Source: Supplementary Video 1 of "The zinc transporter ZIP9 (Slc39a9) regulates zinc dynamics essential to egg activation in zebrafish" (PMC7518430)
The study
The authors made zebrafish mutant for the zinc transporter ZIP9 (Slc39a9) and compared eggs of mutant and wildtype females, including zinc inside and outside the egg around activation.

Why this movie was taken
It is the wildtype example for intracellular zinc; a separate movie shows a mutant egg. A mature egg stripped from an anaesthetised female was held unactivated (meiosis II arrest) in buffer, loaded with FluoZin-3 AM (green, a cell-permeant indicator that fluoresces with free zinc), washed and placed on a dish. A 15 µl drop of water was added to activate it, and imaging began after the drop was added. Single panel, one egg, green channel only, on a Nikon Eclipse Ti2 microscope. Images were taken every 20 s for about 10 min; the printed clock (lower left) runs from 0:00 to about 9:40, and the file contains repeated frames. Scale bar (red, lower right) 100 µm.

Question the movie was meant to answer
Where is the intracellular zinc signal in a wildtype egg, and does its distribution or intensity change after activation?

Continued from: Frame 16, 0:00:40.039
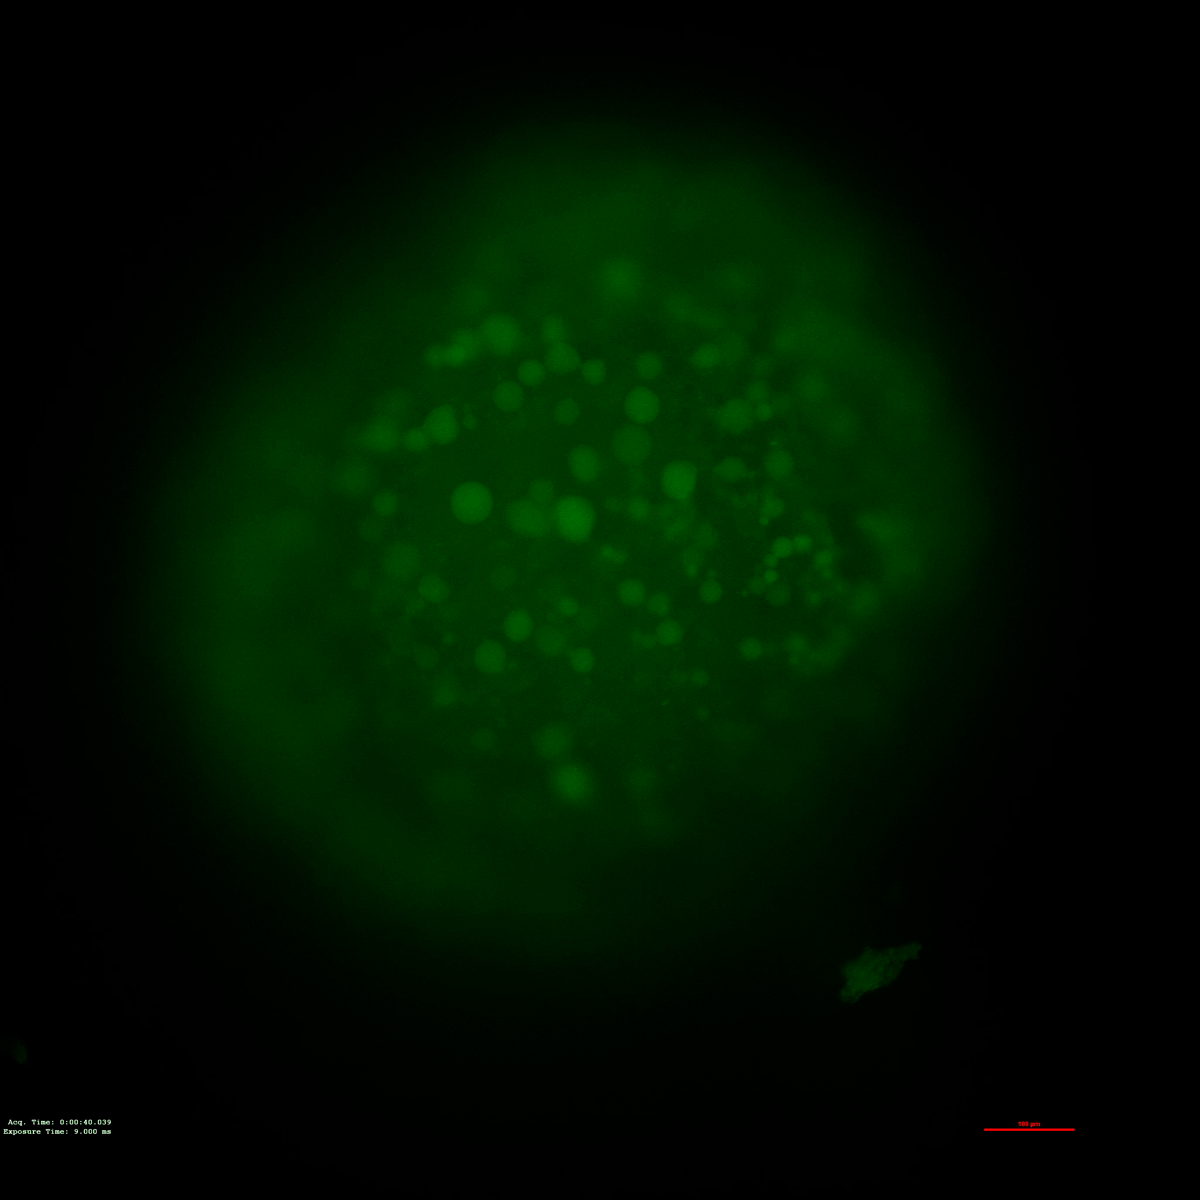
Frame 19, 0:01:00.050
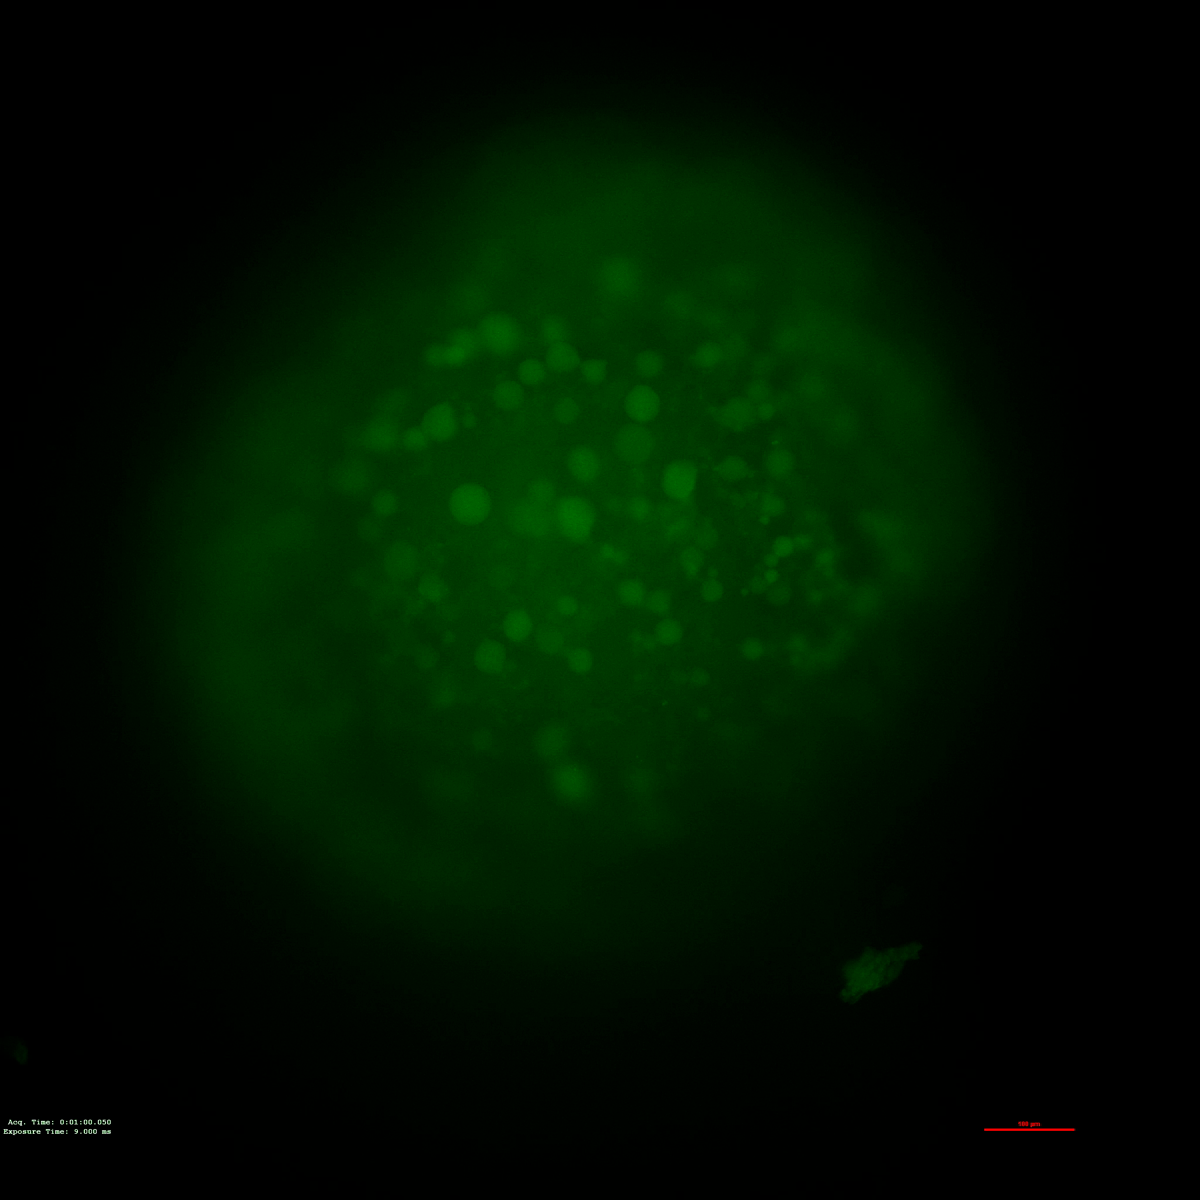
The egg is still losing zinc-bright compartments, but at a slower pace, and the ones already failing keep going the same way. The large compartment beside the brightest central one fades further into a diffuse smear, and the soft-edged one in the lower group loses more of its outline. Neither recovers, which favours one-way emptying, probably through granule fusion, although steady drift out of focus could also do this.

Two fresh changes appear toward the flank: a larger compartment above the small cluster softens and spreads, and one small member of the cluster dims. Most other compartments stay where they were, so release is not sweeping across this area as a single wave.

The ground between the central compartments brightens by another 16% or so, as fast a rise as any so far, while the flank ground stays level. Released zinc and dye collecting under the middle of the egg would fit, as would defocused light. The brightest central compartment loses about a quarter of its contrast mainly because this ground rises; its own brightness hardly falls, so it need not be leaking yet. The faint outer glow has also widened by nearly 30 µm across, which a chorion beginning to lift or added blur could explain.

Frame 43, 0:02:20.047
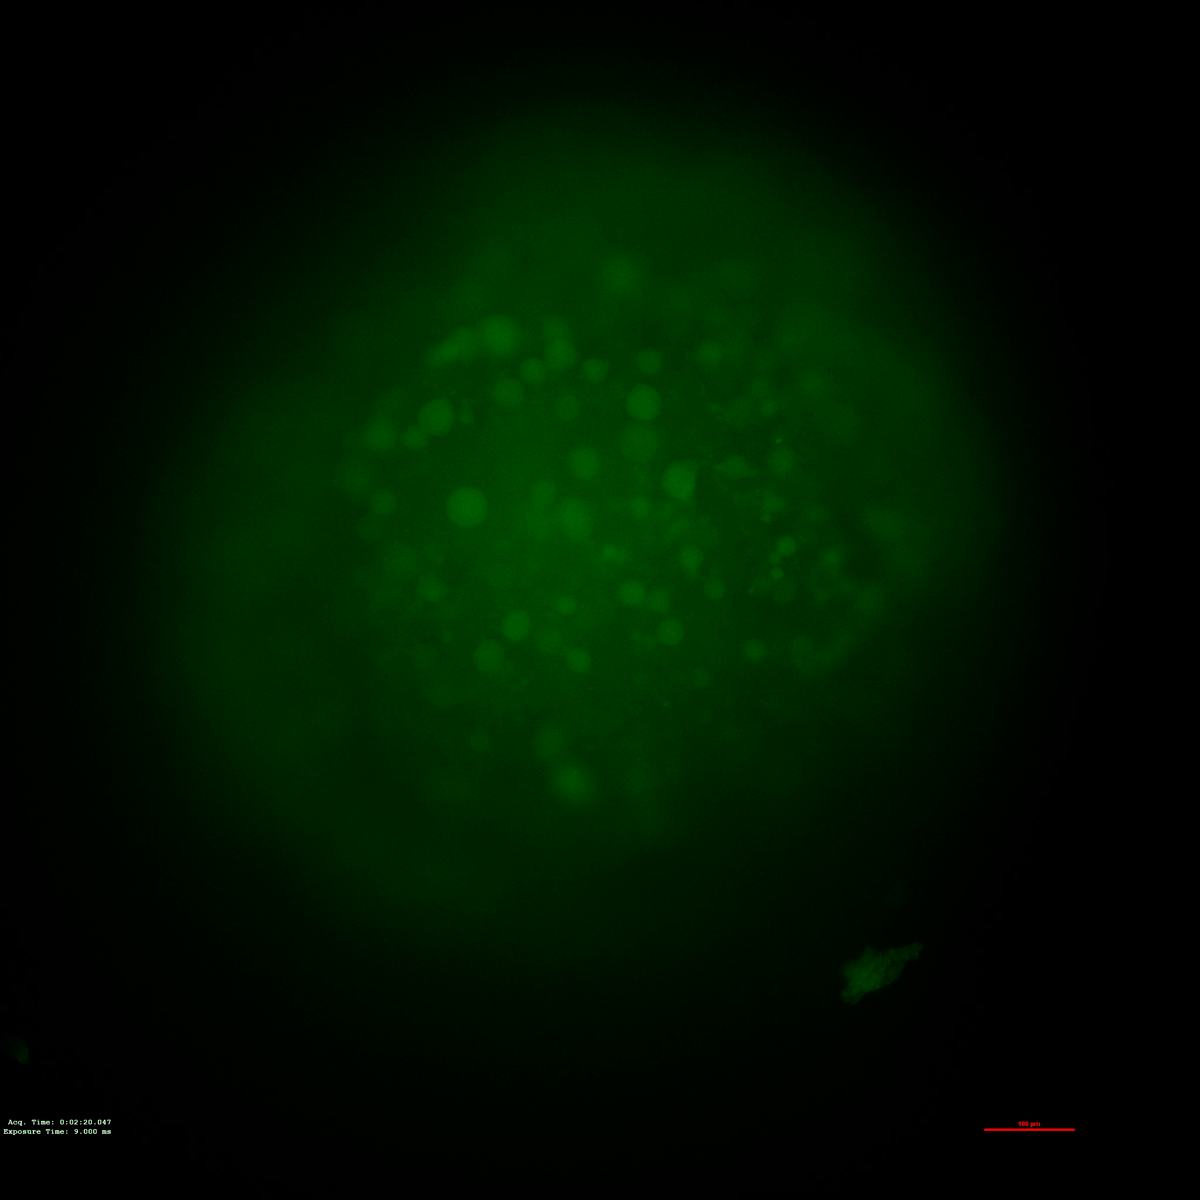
The egg is still emptying zinc-bright compartments singly, and now the large, bright central one joins in. Over about 80 s it softens, dims and loses about a third of its remaining contrast, becoming a diffuse patch, while a similarly large compartment nearby stays round and crisp. Such a gradual fade is slow for membrane fusion itself. A cortical granule might instead open and then release its contents slowly, although sinking below focus would look similar.

The smear beside it spreads further, and several members of the small flank cluster fade. Most other large compartments persist, so zinc stores remain in this part of the cortex.

Meanwhile, the ground between the central compartments gains only about another 4% and levels off by about 1:40, so the steep early brightening has ended even though this compartment is still fading. The egg's outer glow keeps widening, by about 40 µm across, and a faint, rounder halo now extends beyond the lumpy outline of the egg. Released zinc and dye collecting under a lifting chorion could do this, but no chorion edge is resolved and added blur remains possible.

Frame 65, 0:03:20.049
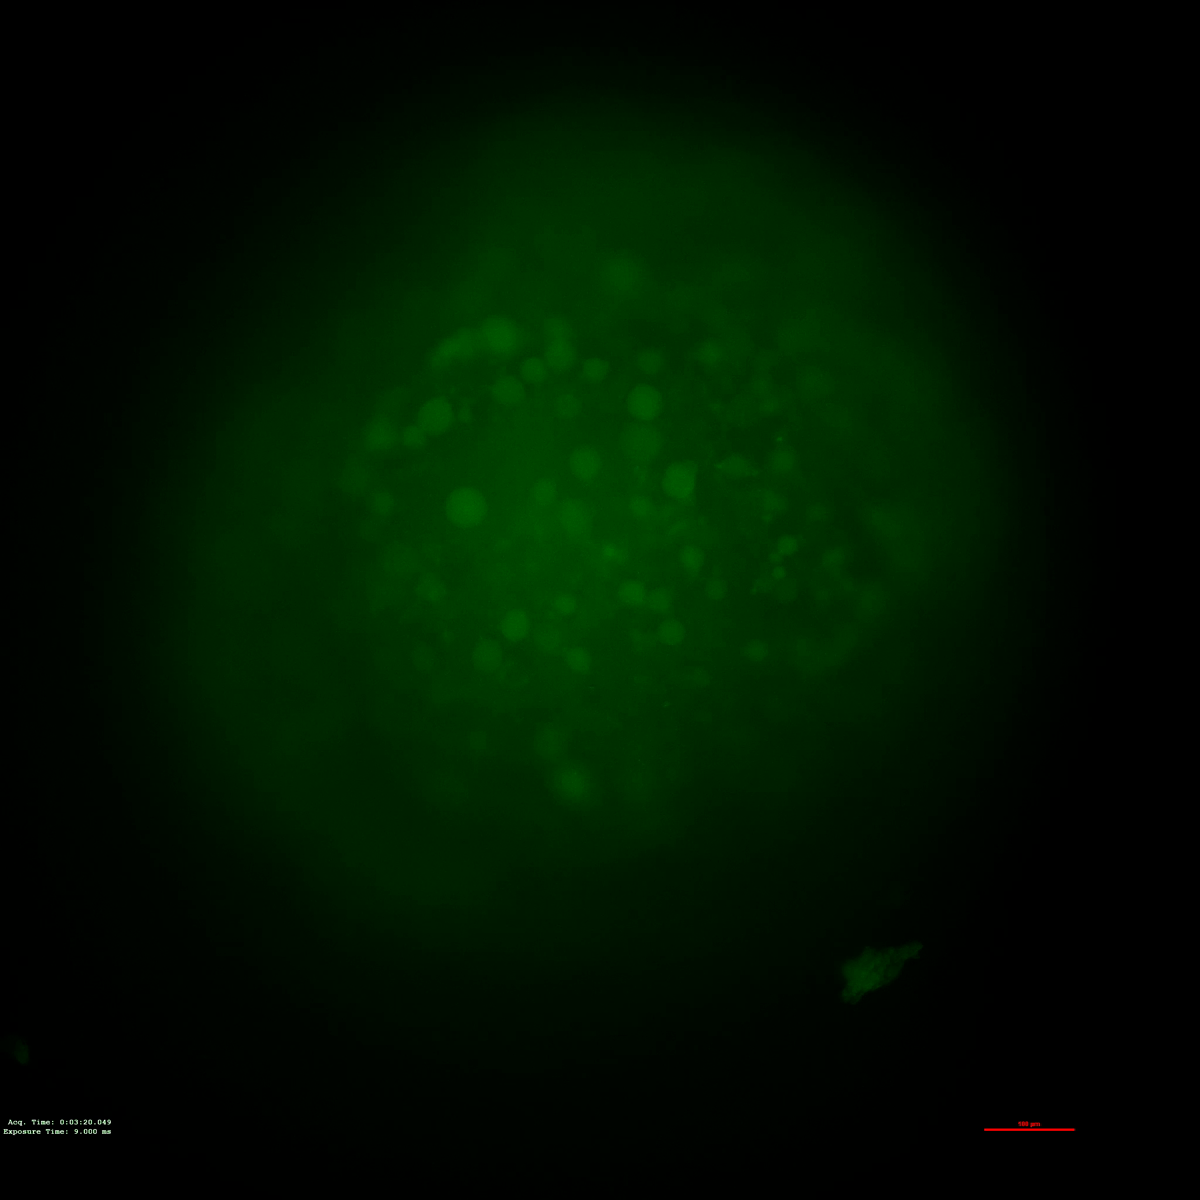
The egg stays in a slow phase: over this minute no large zinc-bright compartment vanishes abruptly, and most keep their positions and round outlines. The clearest single loss is still central, where the formerly brightest compartment fades from a soft patch toward its surroundings, so its emptying has now run for more than two minutes. Several small compartments on the flank and a curved patch near the edge also fade, while other large central ones stay distinct.

One possibility is that the readily released cortical granules have mostly discharged here, leaving granules that respond late or not at all. The survivors could instead be deeper zinc stores or yolk globules, which would not be expected to empty by exocytosis. Their persistence more than three minutes after imaging began makes a mixed population more plausible, but does not identify them.

The compartments barely move, so no clear cytoplasmic streaming is visible in this part of the egg. Signal over the egg's original outline falls by about 2% while the faint signal outside that outline rises by about a tenth, leaving the total unchanged. That is a shift outward rather than the uniform dimming expected from bleaching alone. Contents spreading beneath a lifting chorion would fit, although blur could also move light outward.

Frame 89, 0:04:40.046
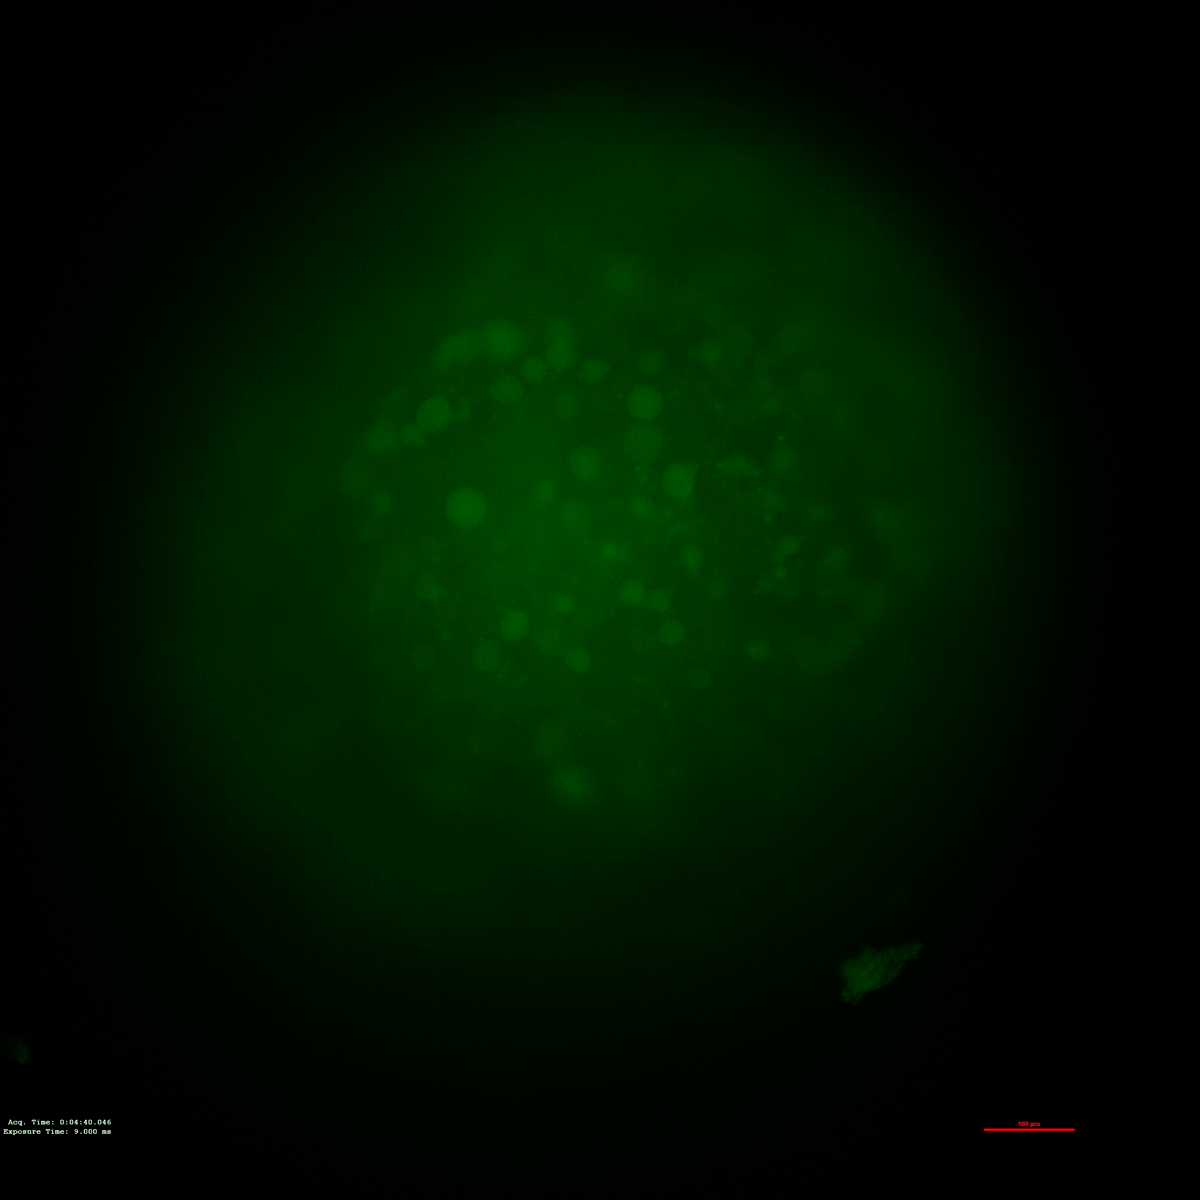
The egg stays in its slow phase, with most of the remaining zinc-bright compartments still holding their contents. Over these 80 s the large round survivors keep their places and outlines, and none disappears abruptly. The losses are small and gradual: a soft-edged central compartment fades nearly into its surroundings, a few neighbours lose contrast, and the small flank cluster dims a little more.

In other work on zebrafish eggs, most cortical granule release is over within several minutes of activation. Survival to nearly five minutes therefore makes it likelier that these compartments are late or unreleased granules, or deeper stores such as yolk globules. Incomplete activation would also leave granules behind, and no lifted chorion or streaming is clear enough to rule that out.

The outer glow spreads slightly while the compartments stand out less. Released zinc and dye dispersing could explain this, but so could haze or bleaching, so the remaining stores need not be leaking.

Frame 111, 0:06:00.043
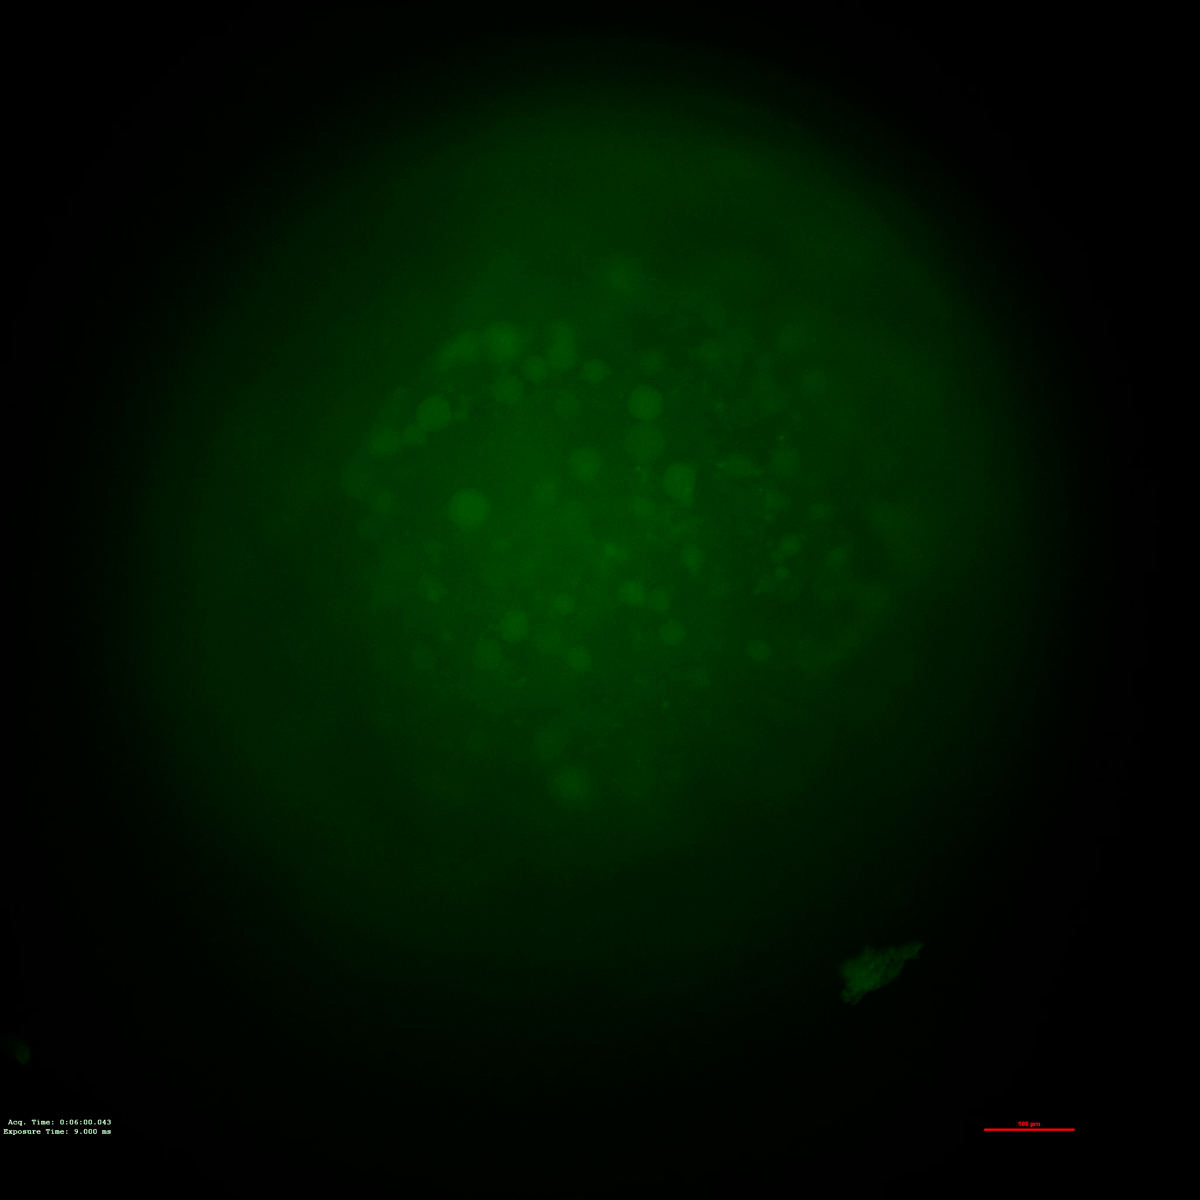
The egg has nearly stopped emptying its zinc-bright compartments in this part of the cortex. Over these 80 s the large round survivors keep their places and outlines, including the pair of neighbours near the centre and the flat-sided one beside them, and none vanishes abruptly. A few small flank points and some already soft compartments near the opposite edge fade slightly, without a sudden step.

This shallow, shared loss of contrast differs from the early one-by-one disappearances. It fits slow dye leakage or slight defocus at least as well as continuing exocytosis, so it is weak evidence for zinc release. Uniform bleaching is less likely, because the total FluoZin-3 signal does not fall. At six minutes, a substantial population of bright compartments therefore remains inside the egg. It may consist of unreleased cortical granules or of yolk-associated stores, and position and persistence alone cannot separate them.

The periphery changes more than the compartments do: the faint outer glow widens by about 15-25 µm across and becomes rounder. A chorion still lifting could do this, although no edge is resolved. The compartments' nearly fixed arrangement shows no streaming toward a blastodisc here, although that flow could lie outside this view or focal plane.

